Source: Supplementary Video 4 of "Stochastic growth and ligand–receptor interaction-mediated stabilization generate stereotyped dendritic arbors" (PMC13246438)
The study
The authors ask how the dendrite receptor DMA-1 and its extracellular ligands, including the skin adhesion protein SAX-7 (L1CAM orthologue), control branching of the PVD sensory neuron. They film dendrites in live, levamisole-treated larvae of wild type and of receptor or ligand mutants.

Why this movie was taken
It shows PVD in a worm lacking SAX-7, for comparison with other genotypes and stages. One panel, greyscale; the bright signal is a fluorescent label in PVD (exact marker not stated for this movie). By the methods, each frame is a maximum projection of 12 planes 0.75 µm apart, every 90 s. The printed clock (min:s) runs from 00:00 to 115:30. Scale bar 5 µm.

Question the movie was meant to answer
How do PVD dendrite branches behave over time when the ligand SAX-7 is absent?

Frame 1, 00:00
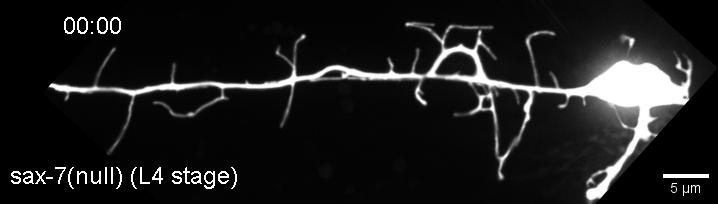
PVD is a nociceptive and proprioceptive neuron that spreads its dendrites in a thin layer between the body-wall muscle and the skin. In wild type, other work shows that its primary dendrite runs along the body and sends out secondary branches, which turn into tertiary branches and then sprout quaternary ones, giving repeated candelabra called menorahs. The skin guides this: SAX-7 and MNR-1, with muscle-derived LECT-2, bind DMA-1 on the dendrite, which promotes actin assembly and stabilises branches along SAX-7 stripes. Without SAX-7 the neuron keeps its receptor but loses that track, so the movie asks whether branches still form, and whether they persist or retract.

Here PVD has built its cell body, a robust primary dendrite and a thick process leaving the soma at a steep angle, probably the axon, with several side twigs. Higher-order branches have started but not organised: long bare stretches of primary separate short stubs and slender, unevenly spaced side branches. Some curve back or run obliquely, and near the soma they form a tangle with apparent loops, though projection could make crossing branches look joined. A few tips bend or fork, but no regular menorah is visible. Initiation therefore seems possible without SAX-7; one frame cannot show which branches are growing or shrinking.

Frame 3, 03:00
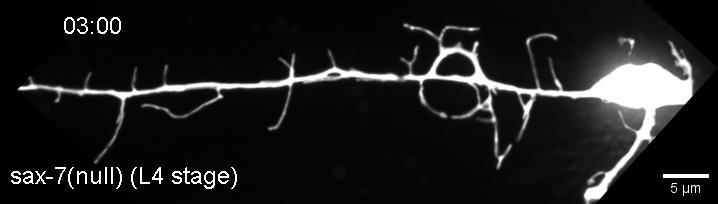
PVD's side branches are being built and dismantled at once, within single 90 s steps, while the primary dendrite stays put (its extra distal length is only a shifted field edge). A new twig appears opposite a long distal branch, another grows from the mid-dendrite bulge after starting as a nub, and a stub near the soma lengthens, each gaining about 2 µm. Meanwhile a distal twig shortens by about half, a side twig on the arch disappears, and two tiny twigs beside the soma are lost. Below the arch, a curved branch extends until it almost meets a facing tip.

The two arms that met in a V near the soma now have a gap between them, so at least that loop was probably contact or overlap, not fusion.

Initiation and outgrowth therefore do not require SAX-7. Probably actin still drives protrusion, perhaps through ligand-independent DMA-1 activity, but without SAX-7 anchorage many branches fail to stabilise. Wild-type turnover is needed for comparison.

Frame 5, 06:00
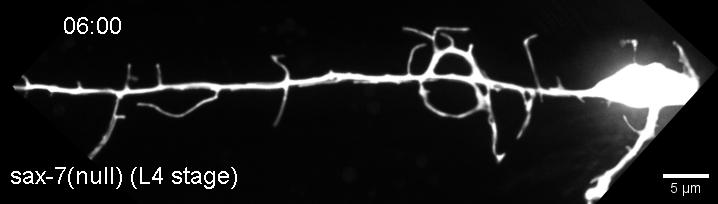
PVD keeps exchanging branches rather than accumulating them: growth often proves short-lived. The mid-dendrite bulge twig that had just formed disappears by 06:00, and the stub near the soma, which had been lengthening, shrinks over both steps to about a third of its length. The hook beside it also withdraws toward its bend. Meanwhile a nub on the arch grows into a curved twig, and a neighbouring forked twig loses an arm and lengthens by about 2 µm by 04:30 before stalling. A new side twig buds from the long distal branch.

Below the arch, the two facing tips join into a continuous strand by 04:30 and remain so at 06:00. In wild type, sister dendrites usually retract after contact, so this may be prolonged contact, overlap or fusion. The arch twig, by contrast, reaches its neighbour but then shows a free tip. Reversals soon after outgrowth fit weak anchorage without SAX-7, although older branches persist, so stability is not abolished.

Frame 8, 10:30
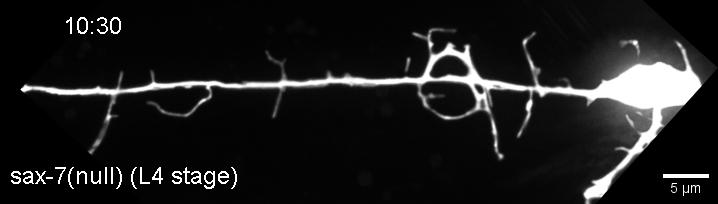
PVD continues to sprout branches and withdraw them within minutes, with the latest steps tilted toward loss. By 07:30, nubs on the loop below the arch and on the presumed axon have grown into twigs about 2.5 µm long; both are shorter at 10:30. The side twig on the long distal branch also extends until 09:00, then shrinks, and a twig near the soma lengthens for only one step. Outgrowth machinery is thus plainly active without SAX-7, while poor adhesive anchoring probably lets protrusions collapse.

The curved twig beside the arch thins and shortens, leaving a fragment with no visible base at 10:30; its base may be too thin to detect or actually severed. The small curved strand above the arch disappears by 07:30.

Not everything is unstable: the mid-dendrite fork extends one arm, and the larger branches endure. The joined strand below the arch also remains continuous, making brief contact less likely, though overlap or fusion remains unresolved.

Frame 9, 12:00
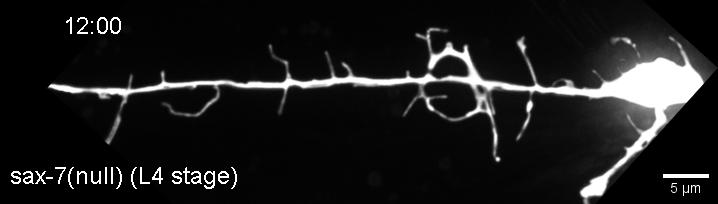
PVD swings back toward outgrowth in this one step. The mid-dendrite bulge, which had already lost one twig, sends out another almost 3 µm long, and the nub beside it lengthens too. A new twig of similar length appears near the base of the loop below the arch, and a shorter one emerges where the primary dendrite meets the soma. Repeated sprouting from the bulge suggests that some sites stay competent to branch, probably through local actin nucleators, so SAX-7 loss has not exhausted initiation.

Loss continues alongside. The detached-looking piece beside the arch is gone, leaving only a nub, which fits either retraction through a very thin base or clearance of a severed tip. The side twig on the long distal branch is no longer visible, and the branch nearest the soma loses its hooked tip. The strand below the arch remains continuous. These gains tell us about initiation; only later frames can show whether they last.

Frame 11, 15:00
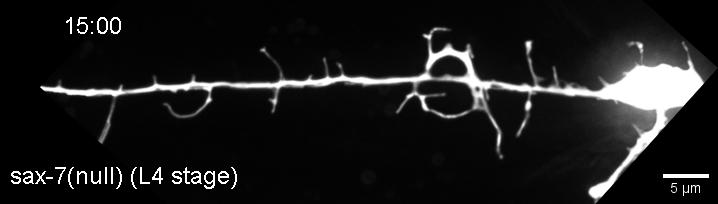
PVD's newest branches are already giving ground, showing that the burst at 12:00 was mostly brief protrusion. The longer twig on the mid-dendrite bulge shortens over both steps to just over 2 µm, while its neighbour lengthens until 13:30 and then loses about a third or more. The twig where the primary dendrite meets the soma also withdraws, and the twig on the presumed axon loses nearly half its length.

At the loop below the arch, one twig extends inward, then partly retracts, while its oblique neighbour shrinks and regrows. Tips can therefore switch direction within 90 s, probably as actin assembly outpaces or lags behind disassembly and pulling, with no SAX-7 track to hold the gain.

Near the soma, a small side branch makes a ring against the primary at 13:30 that collapses by 15:00, so contact there was not lasting. A roughly 2 µm twig then appears close by, and nubs emerge distally: initiation continues as older branches and the joined strand persist.

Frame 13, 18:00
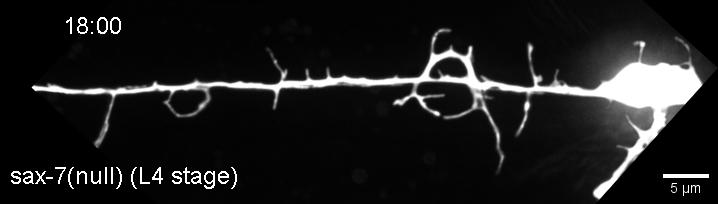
PVD opens one dendrite contact and closes another, so its loops are being remodelled. The strand below the arch, continuous since 04:30, parts by 18:00, leaving a gap of under 1 µm between two facing arms. About 12 minutes of contact followed by clean separation favours prolonged touching over fusion, although a thin fused bridge could also break. In wild type, sister dendrites usually retract after contact; here that response may be slow, or tension may have pulled the arms apart. Distally, a short sprout from the primary dendrite approaches the tip of the curved branch at 16:30, and the two appear joined at 18:00.

Twigs remain short-lived. One about 2 µm long above that curved branch, and another on the mid-dendrite fork, appear at 16:30 and are gone by 18:00. One bulge twig disappears while a neighbouring nub lengthens. The presumed axon gains net, with one twig regrowing and a second emerging. Without SAX-7, initiation therefore continues, but few new twigs hold.

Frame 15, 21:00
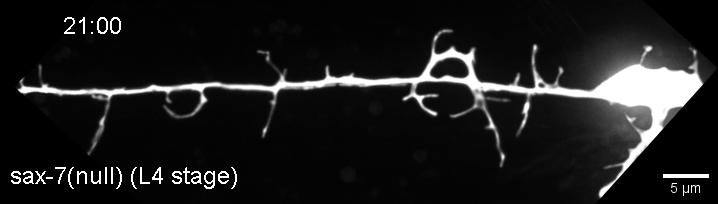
PVD separates both of its loop contacts while pushing out a longer branch, so touching arms are not locked together. The distal pair that met at 18:00 is apart by 19:30 and still apart at 21:00. Below the arch, the gap between the facing arms widens to about 1.5 µm, further favouring contact over fusion. Withdrawal after touch fits the self-avoidance known in wild-type PVD, though tension could do the same.

Opposite the forked distal twig, a stub doubles to about 5 µm by 19:30 and then holds at 21:00, while the twig's tip turns sideways. PVD can therefore make a long run and a tertiary-like bend without SAX-7; whether either lasts is open.

Elsewhere turnover continues. A bulge twig is lost and a hooked sprout above the distal loop comes and goes. On the presumed axon, one twig shrinks to a nub as another, about 2 µm long, emerges nearby and the upper twig forks, so sprouting sites probably shift as local actin assembly changes.

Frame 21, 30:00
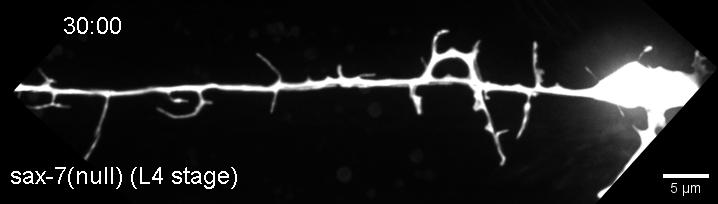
PVD takes apart its larger experiments in growth here. The roughly 5 µm branch opposite the forked distal twig loses about half its length by 24:00 and then stays a short stub, while the twig's sideways tip straightens into an oblique one. Neither the long run nor the tertiary-like turn therefore lasted, as expected if nothing anchors them without SAX-7.

Below the arch, both arms that had touched now withdraw: one shortens to a stub by 27:00, still attached at its base, while the other becomes a short downward twig. This strongly favours contact over fusion. Beside them a new contact runs the same course faster: an oblique twig sprouts from the long branch at 24:00, reaches the neighbouring branch at 25:30 and has pulled back by 27:00. Self-avoidance-like retraction thus seems to work, though poor adhesion could do the same.

Sprouting continues. Twigs keep appearing and shifting around the mid-dendrite bulge, a twig beside the arch peaks at 27:00 and soon collapses, and the distal end and curved branch gain new side twigs. The presumed axon sheds its lower twigs, and its upper one nearly meets a facing soma twig before backing off.

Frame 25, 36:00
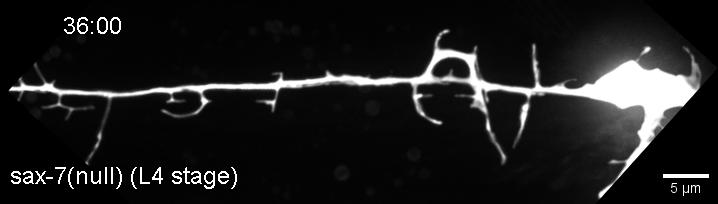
PVD regrows one of the arms it had just withdrawn, so retraction after contact does not retire a branching site. The twig below the arch lengthens steadily, gaining about 2 µm, and curves back toward the branch whose arm it once touched; by 36:00 both sides carry short sideways twigs pointing at each other, not touching. Any repulsion from the earlier contact was therefore local and temporary, and actin assembly probably resumed at the surviving base.

Distally, a side branch extends alongside the primary by 34:30 and bears a small side twig at 36:00, another tertiary-like run made without SAX-7, though its durability is untested.

Losses balance these gains. The oblique arm of the forked twig shrinks from nearly 4 µm to about 1 µm, although its lower partner gains a sideways twig. Twigs at the mid-dendrite bulge collapse to nubs, and the long branch below the arch drops a side twig. The soma twig and the facing axonal twig both withdraw, while a new twig of nearly 2 µm appears farther along the presumed axon at 34:30 and holds.

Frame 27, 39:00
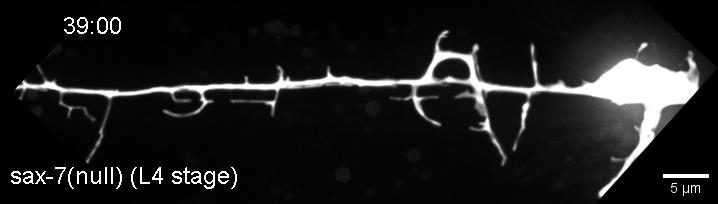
PVD swings back toward outgrowth, mainly as sideways runs from existing side branches. The sideways twig on the lower arm of the mid-dendrite fork first halves to about 1 µm, then reaches nearly 5 µm by 39:00. A gain of almost 4 µm in 90 s suggests a strong local burst of actin assembly, so SAX-7 is not needed for fast tertiary-like extension.

Below the arch, the regrown branch sprouts a new twig of about 2.5 µm opposite the older one, making a cross. Its inward twig lengthens while the facing twig shortens and regrows, narrowing their gap without contact. The long branch also gains a side twig.

The distal run fails its first durability test: it shortens from both ends by 37:30, then loses one arm while the other kinks away from the primary. The curled twig near the soma collapses, and two short sprouts on the primary peak at 37:30. The missing element is probably anchorage to hold these runs.

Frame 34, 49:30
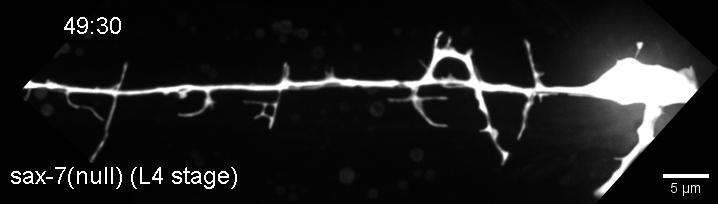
PVD joins neighbouring branches and pulls them apart twice here, again arguing for self-avoidance rather than fusion. The sideways twig on the mid-dendrite fork and a short twig from the curved distal branch meet by 40:30 and look joined at 42:00. The strand parts at 43:30, and by 45:00 both sides have withdrawn, the fork's twig losing roughly half of the 7 µm span. Retraction of both partners is what contact repulsion would produce, though tension in a weakly anchored strand could also do it. The remnant then forks, and one tine closes a small ring with the fork's lower arm by 48:00. The kinked distal run likewise reaches, or overlaps, the long distal branch at 42:00-43:30, backs off by 45:00, touches again at 46:30 and then sits just short of it.

Some growth does hold. Opposite that long branch, a twig of about 3 µm appears between 40:30 and 42:00 and persists to 49:30. Below the arch, the inward twig lengthens by about 1 µm as the facing broad twig collapses, and the curved branch's tip turns to run parallel to the primary dendrite.

Elsewhere, sprouts on the arch rise and shrink, and the axonal twig that arose at 34:30 survives to 49:30, though shortened. Lacking SAX-7 thus allows survival for minutes, but not dependable retention.

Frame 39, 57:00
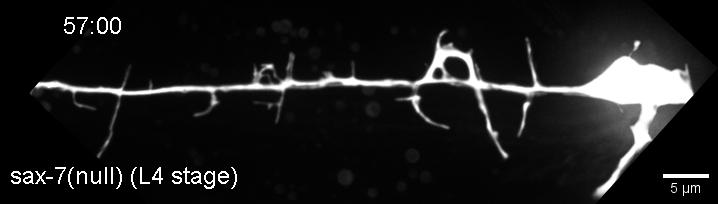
PVD drops most of its sideways runs while launching fresh sprouts elsewhere, so turnover is still lively nearly an hour in. The kinked distal run, already just short of the long distal branch, pulls farther back between 51:00 and 52:30, ending near half its earlier length; withdrawal after repeated contact again fits self-avoidance, though weak adhesion could suffice. Below the arch, the inward twig shrinks at each step, from about 3 µm to 1 µm by 54:00, undoing its earlier gain. The mid-dendrite fork's sideways remnant loses its own fork and ring, and the long-lived axonal twig is gone by 52:30.

Beside the mid-dendrite bulge, a twig of about 3 µm shoots out in one step by 52:30 and shortens to about 2 µm by 57:00. Beside the fork, nubs grow after 54:00 into a branched tuft, probably a local actin burst. Within the arch, a sprout appears to bridge to its wall, enclosing a small loop that lasts from 54:00 to 57:00; contact, overlap and fusion all remain possible.

The larger branches and the twig opposite the long distal branch persist, so side twigs bear most of the turnover without SAX-7.

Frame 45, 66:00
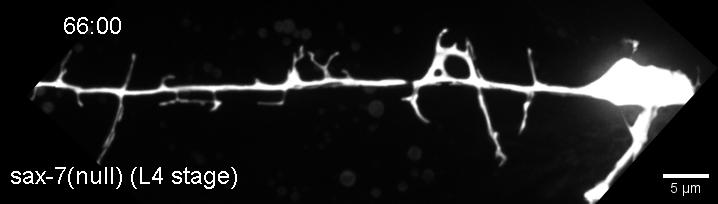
PVD converts a failing branch into a turn and builds a fork elsewhere, so menorah-like shapes arise without SAX-7. The mid-dendrite fork's lower arm loses its end by 60:00, but its sideways twig stays, leaving an L about 3 µm long that slowly shortens. The curved distal branch, this L's earlier partner, sends a twig of about 3 µm back toward it by 63:00, stops about 0.5 µm short and withdraws by 64:30, so the two sites still grow toward each other after parting. The bulge spreads into a broad web at 58:30, sharpens into a twig by 60:00, then forks into a Y about 3 µm tall, probably as branched actin becomes bundled.

Distally, a new side branch turns to run along the primary dendrite, apparently meeting the curved branch by 66:00; contact or overlap is likelier than fusion. A twig of about 3 µm also rises near the distal end after 61:30. Meanwhile the tuft beside the fork collapses, and the curved branch below the arch loses about 2 µm. The small loop in the arch persists.

The primary dendrite shows a narrow gap beside the arch, which has come and gone since 37:30 and fills completely at 64:30. That reversibility points to a thin or out-of-volume stretch rather than a break.

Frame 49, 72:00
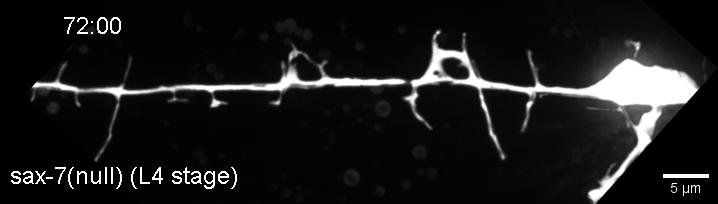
PVD again turns touching branches into temporary loops, closing two while withdrawing from another. Between the mid-dendrite fork and the bulge, the Y's inner arm extends to the fork's upper branch by 67:30-69:00, and the two still look joined at 72:00 as the Y's outer arm shrinks. Near the soma, a thin twig from the presumed axon bridges to the underside of the cell body, faintly at 66:00 and clearly by 69:00. Contact or overlap remains likelier than fusion in both. The distal run that met the curved branch breaks away by 69:00 and shortens to a stub of 1-2 µm by 72:00, and the mid-dendrite L shortens to about 1 µm. Tertiary-like turns can thus form without SAX-7, but probably lack the anchorage to hold them.

Initiation also reaches the cell body: where the new strand meets the soma, a faint trace at 70:30 becomes a thin sprout about 4 µm long at 72:00, running alongside the primary dendrite, probably through a rapid burst of actin assembly. Below the arch, the curved branch straightens outward and regains about 1 µm.

The gap in the primary dendrite is less distinct around 69:00-70:30, then clear again, favouring a thin or out-of-volume stretch over a break.

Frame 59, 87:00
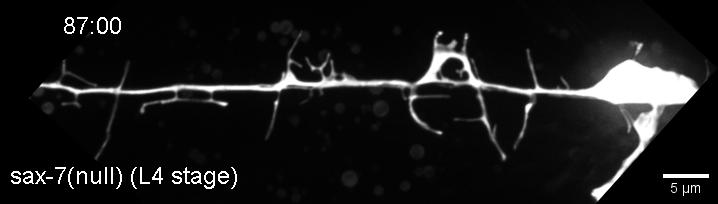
PVD now builds its most menorah-like arrangement so far. Two side branches between the long distal branch and the mid-dendrite fork turn along the primary dendrite; their arms meet at 75:00, separate at 76:30, and join again by 79:30. The rail they form reaches about 9 µm by 81:00 and holds that length to 87:00. SAX-7 is therefore not essential for a long tertiary-like run, perhaps because other adhesion supports it, but joining may be only contact, and the rail lies only about 1.5 µm from the primary.

The mid-dendrite fork's lower arm shows how fast unanchored outgrowth can be: from about 2 µm at 81:00 it gains over 3 µm in one step, exceeds 7 µm by 85:30, then drops back to about 5.5 µm at 87:00. Below the arch, the curved branch and its neighbour each push out a twig of about 4 µm parallel to the primary, mostly between 82:30 and 84:00, probably through local actin bursts.

Other structures fail: the soma sprout is gone by 75:00, the loop between fork and Y opens by 75:00, one beside the branch nearest the soma appears at 76:30 and opens by 79:30, and a strand spanning the arch from 76:30 breaks by 85:30, leaving a stub that forks. On the soma's far side, a long curved process reaches inward by 75:00 and largely withdraws by 87:00. The primary dendrite's gap partly fills at 87:00, further arguing against a lasting break.

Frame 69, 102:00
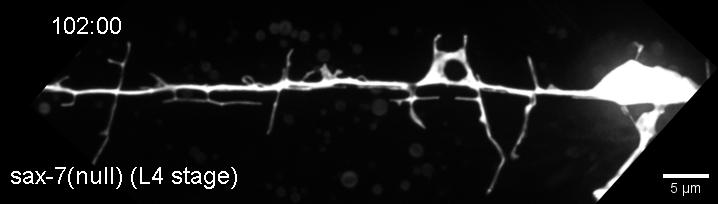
PVD keeps forming and breaking contacts, but its larger framework is now holding some growth. Below the arch, the facing side branches send twigs toward each other that stop short by 91:30 and then shrink. One regrows to about 3.5 µm and meets a new downward sprout from the arch's base at 99:00. By 102:00 the sprout is gone and the twigs again face across a gap, consistent with contact-triggered retraction, though unanchored protrusions could also collapse. A loop beside the branch nearest the soma forms again by 93:00, opens at 100:30 and is lost by 102:00.

The rail survives, losing about 2 µm of distal length while its proximal end first slips back about 1 µm and then advances, for a net gain of about 4 µm, so tertiary-like runs can last tens of minutes without SAX-7. The long branch below the arch gains about 4 µm by 91:30, turns, and keeps it; some residual adhesion probably supports both.

The arch absorbs its inner stub and small loops into a broad web around one round opening, probably as sheet-like protrusions fill in. The curved branch and the mid-dendrite Y shrink.

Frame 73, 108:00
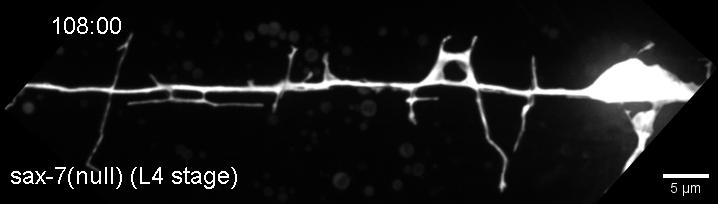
PVD rebuilds its longest tertiary-like run while pruning many of the side twigs around it. The rail's proximal end drops back about 1.5 µm by 103:30 and recovers by 106:30. Its distal end gains roughly 3-4 µm, mostly after 105:00, making it nearly 15 µm long. Both ends are thus still dynamic and its core is retained, so stability without SAX-7 is local, perhaps through residual adhesion.

Protrusion elsewhere stays brief. Above the rail and beside the mid-dendrite fork, twigs of 3-4 µm are present at 106:30 and mostly gone by 108:00. The fork's lower arm shortens, rebounds at 105:00 and ends at about half its length; the facing twig below the arch disappears, leaving no partner to touch. The loop at the bulge becomes one upright twig nearly 3 µm tall by 108:00, probably as its actin becomes bundled.

Beside the presumed axon's base, the strand to the soma, attached since about 69:00, loses its visible upper attachment by 108:00, perhaps another contact released after a long hold.

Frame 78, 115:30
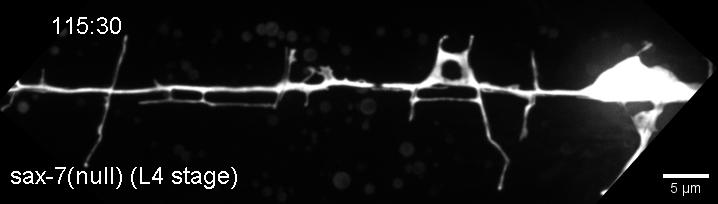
PVD ends the movie by making, breaking and remaking a bridge, so contact does not dependably repel its branches. Below the arch, the inward twig first shortens and sprouts a spur, then regrows as a nub on the long branch extends to meet it. They look joined at 112:30, stand nearly 2 µm apart at 114:00, and span about 7 µm again at 115:30. This opening argues against stable fusion; probably each tip withdraws briefly while actin assembly soon restarts behind it. Whether the last contact would hold is unknown.

The rail's proximal end retracts about 2 µm by 111:00, regrows almost to the mid-dendrite fork's lower arm by 112:30, and meets it at 115:30, giving two ladder-like tertiary runs without SAX-7. Smaller twigs still turn over: the bulge's upright twig collapses and a curled tuft replaces it. The primary dendrite's gap beside the arch has closed, and a new one comes and goes about 2 µm farther from the soma; a gap that shifts and refills is more likely a moving thin or out-of-volume stretch than a break.

Overall, PVD still initiates and extends branches, while retention is patchy.

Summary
PVD builds its dendrite by continual actin-based protrusion and retraction (mechanism known from other work). Skin SAX-7, with its co-ligands, normally engages DMA-1 to guide and stabilise higher-order branches. Without SAX-7, the soma, primary dendrite and several large side branches persist from 00:00 to 115:30, while finer twigs sprout, stall, turn and withdraw within minutes. Twigs formed by 12:00 were already shrinking by 15:00, a roughly 5 µm branch that grew by 19:30 had lost about half its length by 24:00, and the mid-dendrite fork's lower arm shot from about 2 to over 7 µm between 81:00 and 85:30 before shrinking again. Neighbouring branches also meet and part: the strand below the arch, joined from 04:30, opened by 18:00. Later, some growth lasts longer. Two side branches turned along the primary dendrite, met around 66:00, parted, and after further contacts formed a rail that was about 9 µm long by 81:00, nearly 15 µm by 108:00, and reached the mid-dendrite fork at 115:30. A second bridge formed below the arch. Residual adhesion probably supports these runs, but no regular set of menorahs appeared.

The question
The movie answers it partly. Without SAX-7, PVD branches still initiate, extend, fork and make tertiary-like turns, but most fine twigs are soon lost. Comparing 00:00, 15:00 and 36:00 shows turnover around a lasting framework; 72:00 shows sparse, short branches; and 115:30 shows that long runs can form and, for the rail, survive for tens of minutes. The loss therefore does not abolish outgrowth or all stability; retention is patchy and organisation poor. The paper's L3-captioned wild-type movie suggests the defect is mainly retention: over 10.5 min about 9% of thin-branch length was lost here against about 1% there, while gains were closer (about 7% and 4%). This compares one animal each; the other sax-7 movie gave an intermediate loss of about 3%. A DMA-1 mutant that cannot bind its ligands also has overactive tips (PMC12680191), but this movie cannot show that DMA-1 drives the remaining growth. The stage stays open: both sax-7 files are printed L4, and the wild-type movie captioned L4 is printed L3 despite full menorahs, so the printed labels do not settle it. More animals and certain staging are needed.

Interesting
First, the rail and the bridge below the arch both lie only about 1.5 µm from the primary dendrite at 115:30, whereas tertiary branches in the L3-captioned wild-type movie lie about 7-10 µm away. They are therefore probably not remnants of the normal sublateral line; a SAX-7-independent cue, or spacing from the primary itself, might position them. Confidence is low to moderate; measure offsets across animals and image muscle, epidermal and LECT-2 markers in sax-7 mutants, adding lect-2 or mnr-1 loss.

Second, contacting branches separate, yet sometimes regrow toward the same partner (04:30-36:00, 40:30-63:00 and 112:30-115:30). Repulsion may be local and brief, though weak adhesion could explain withdrawal. Separation is clear; its cause is uncertain. Compare retraction after contact and without contact, with and without self-avoidance factors such as UNC-40 or MIG-14, using faster imaging.

Third, the arch changes from a strand bearing twigs into a broad web around one round opening (36:00, 72:00, 115:30). Sheet-like protrusion may substitute for twig outgrowth. The shape change is clear, the mechanism speculative; test it with membrane and actin reporters at higher axial resolution.

